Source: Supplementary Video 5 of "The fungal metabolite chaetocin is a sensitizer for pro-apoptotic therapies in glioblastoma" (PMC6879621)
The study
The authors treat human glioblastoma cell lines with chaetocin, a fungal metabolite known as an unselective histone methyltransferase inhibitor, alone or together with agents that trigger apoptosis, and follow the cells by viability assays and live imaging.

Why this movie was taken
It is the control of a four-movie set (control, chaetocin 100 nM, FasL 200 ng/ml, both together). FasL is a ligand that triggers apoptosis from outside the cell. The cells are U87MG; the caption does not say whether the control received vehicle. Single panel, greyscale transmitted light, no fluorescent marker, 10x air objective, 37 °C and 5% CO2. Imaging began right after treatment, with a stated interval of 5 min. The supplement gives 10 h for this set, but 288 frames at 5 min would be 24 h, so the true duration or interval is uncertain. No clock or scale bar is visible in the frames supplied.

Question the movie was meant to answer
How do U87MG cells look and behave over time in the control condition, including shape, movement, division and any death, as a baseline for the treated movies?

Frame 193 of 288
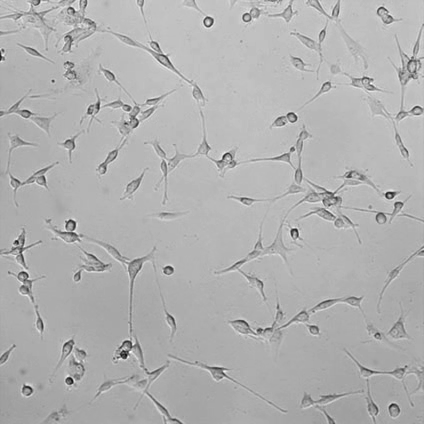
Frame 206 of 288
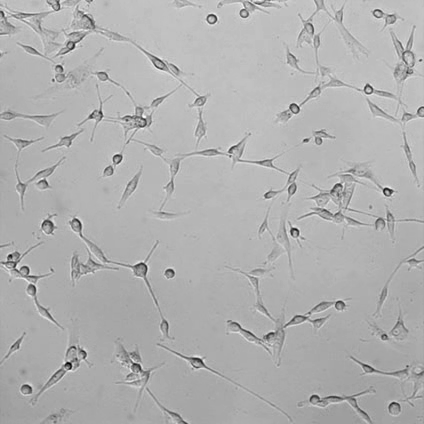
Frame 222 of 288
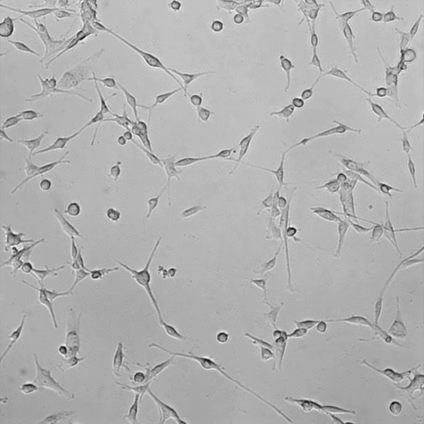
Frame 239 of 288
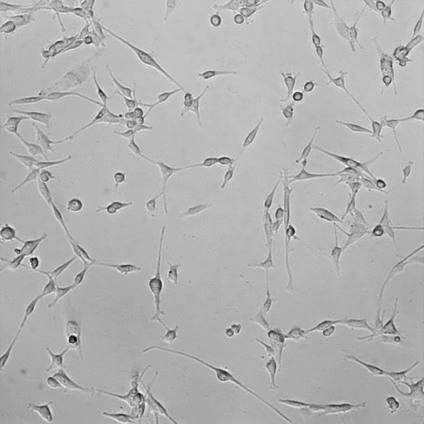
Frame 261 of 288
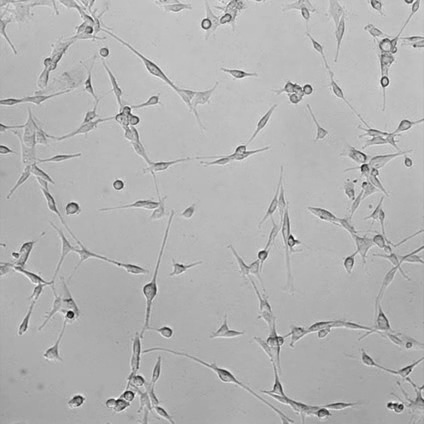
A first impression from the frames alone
An isolated sphere bursts into two clumps of knobs, regathers as one body and respreads. Seen: a smooth sphere (206-214) is two small knobby clumps at 222, a single round body at 230 and a small attached cell with processes by 238-246. It is isolated, so two neighbours meeting cannot easily explain it. Established: blebbing at the cell poles accompanies mitotic exit. Inference: the two-clump form followed by one body suggests a cleavage that started and regressed, which would leave a binucleate tetraploid cell. This could be a route to ploidy change in untreated glioblastoma cells. Reversible blebbing without mitosis is the main alternative.

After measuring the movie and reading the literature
Violent dividing cell regathers; failed division not shown
One glioblastoma cell that stayed round for about 50 frames burst into knobs, drew back into one outline and crawled on, but two or three of seven similar cells in the same movie also looked like one body before two cells slid apart, so the movie cannot show that its division failed.

What cannot be said comes first: no nucleus or membrane is labelled, so whether this cell ended with one nucleus, two, or as two sisters is untested. The size test I could run did not decide it.

What the cell does. A spread cell left of centre rounds up near frame 165 and stays a smooth sphere until 217. Within one frame its surface erupts into knobs, and by 220-221 it has stretched from 16 to 25 px along one axis while the other stays near 14 px. Two unequal lobes stand side by side at 222-228. From about 230 there is one outline, which grows processes and crawls to the end. The frames are continuous and steady. The observation stands, for one cell.

What it most likely is. The same eruption ends in two cells in six followed cases: one here, three in one control, one in another control, one under FasL. With the one-axis stretch and two lobes, this points to a very blebby mitotic exit. That is inference. The rounded phase, some 4 h at the stated interval, is long beside five cells here that round for about 8-13 frames before cleaving, judged by eye.

Did division fail? The first reader argued that isolation excludes two cells lying together. It excludes strangers, not sisters. Of seven exits in this movie that reach one outline, two clearly resolve into two cells, one probably does, two stay single while followable, and two are lost. At 10x, one outline is therefore not one cell. The target keeps one outline for 58 frames, longer than the three that resolve, which favours failure. Its two-part look at 254-264 and 286-288, and a respread body that is the smallest of the five compared (114 px against 137-183), do not. A carried dark dot leaves open a very unequal division. Long rounding does not predict the outcome in these few cells.

The paper. Fig. 3 plots counts to 10 h, Supplementary Fig. 3 viability, Supplementary Fig. 8 cell-cycle classes with none above 4N. No passage read treats division in controls. Blebs in normal anaphase, excess blebbing with multinucleation, and daughters regressing into one cell are published in other lines; a brightfield protocol warns that cytokinesis is hard to score.

Conclusion. A real event of a known kind; the tetraploid reading is untested. H2B and membrane labels would settle it. A practical caution: in these movies a burst of knobs is not by itself evidence of death.

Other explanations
1. Blebbing without mitosis, or recovery from sublethal apoptosis: about 0.15. For: chaotic knobs, long rounding, no plate seen. Against: one-axis stretch, two lobes, same form in cells that yield two. Untested: no caspase or DNA marker. Death-like bursts under treatment mostly stayed dark or dispersed, but one FasL object (86-124) has a living cell emerge beside it.
2. Very unequal division or loss of one daughter: about 0.15. For: unequal lobes at 222-226, carried dark dot, and the smallest respread body of the five compared (median 114 px against 137, 156, 181 and 183). Against: its sphere was also among the smaller (158 px against 171-189 in those four), spreading differs between cells, and no fragment was seen taken up.
3. A second cell wandering in, or replacement of a corpse: under 0.05; the object is continuous and isolated at 205-240.
4. Imaging artefact: under 0.02.
Cause of the long arrest (light, culture stress, drug carrier) is untested.

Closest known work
Nearest opened: PMC4891019 (passages): time-lapse of RPE-1 and LC-HK2 cells; about 20% of mitotic cells under chrysotile regress to one multinucleate cell after 4-16 h in cytokinesis, and some daughters re-fuse. Same: division followed by one body. Differs: fibre treatment, nuclei seen, so failure is proven there and not here.
PMC8065111 (passages): HeLa blebs at the poles in normal anaphase; DIAPH1 loss gives more blebs and more multinucleate cells. Same: blebbing at mitotic exit. Differs: perturbation, markers.
PMC5438690 (passages): in spheroids, two anaphase daughters become one round cell by 50-64 min. Differs: 3D, other lines.
PMC6838936 (passages): brightfield fate tracking; says cytokinesis is difficult to score.
Seen as search openings only: PMC8490981, PMC7098889.
Left as new: only that such bursts occur in U87MG controls; no U87MG report turned up in 8 searches, which is not proof of absence.

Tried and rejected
- Size after respreading: target median 114 px; outlines that later resolve into two 137, 156 and (probably) 181; the other single survivor 183. It does not favour an enlarged cell and does not separate one cell from two. The intended lone-daughter reference failed, because its mask took in both cells, and one frame of the 181 group leaked into a neighbour.
- Blebbing index: target 1.20 against 1.19 and 1.10 for cleaner cleavages; no separation. Several of its sphere footprints (e.g. 370, 430) merged with neighbours.
- Long rounding predicts one body: not supported; the cell rounded about 98-135 probably gives two, and short-rounded cells in video 13 also burst. Rounding starts judged by eye.
- Spread-increase ranking also picks ordinary respreading; no rate claimed. The seven exits are examples, not a census.
- Sphere templates caught dust; replaced.
- Target footprint after 221 in a check merges with the neighbour; not used.
- One strip used wrong coordinates; redone.

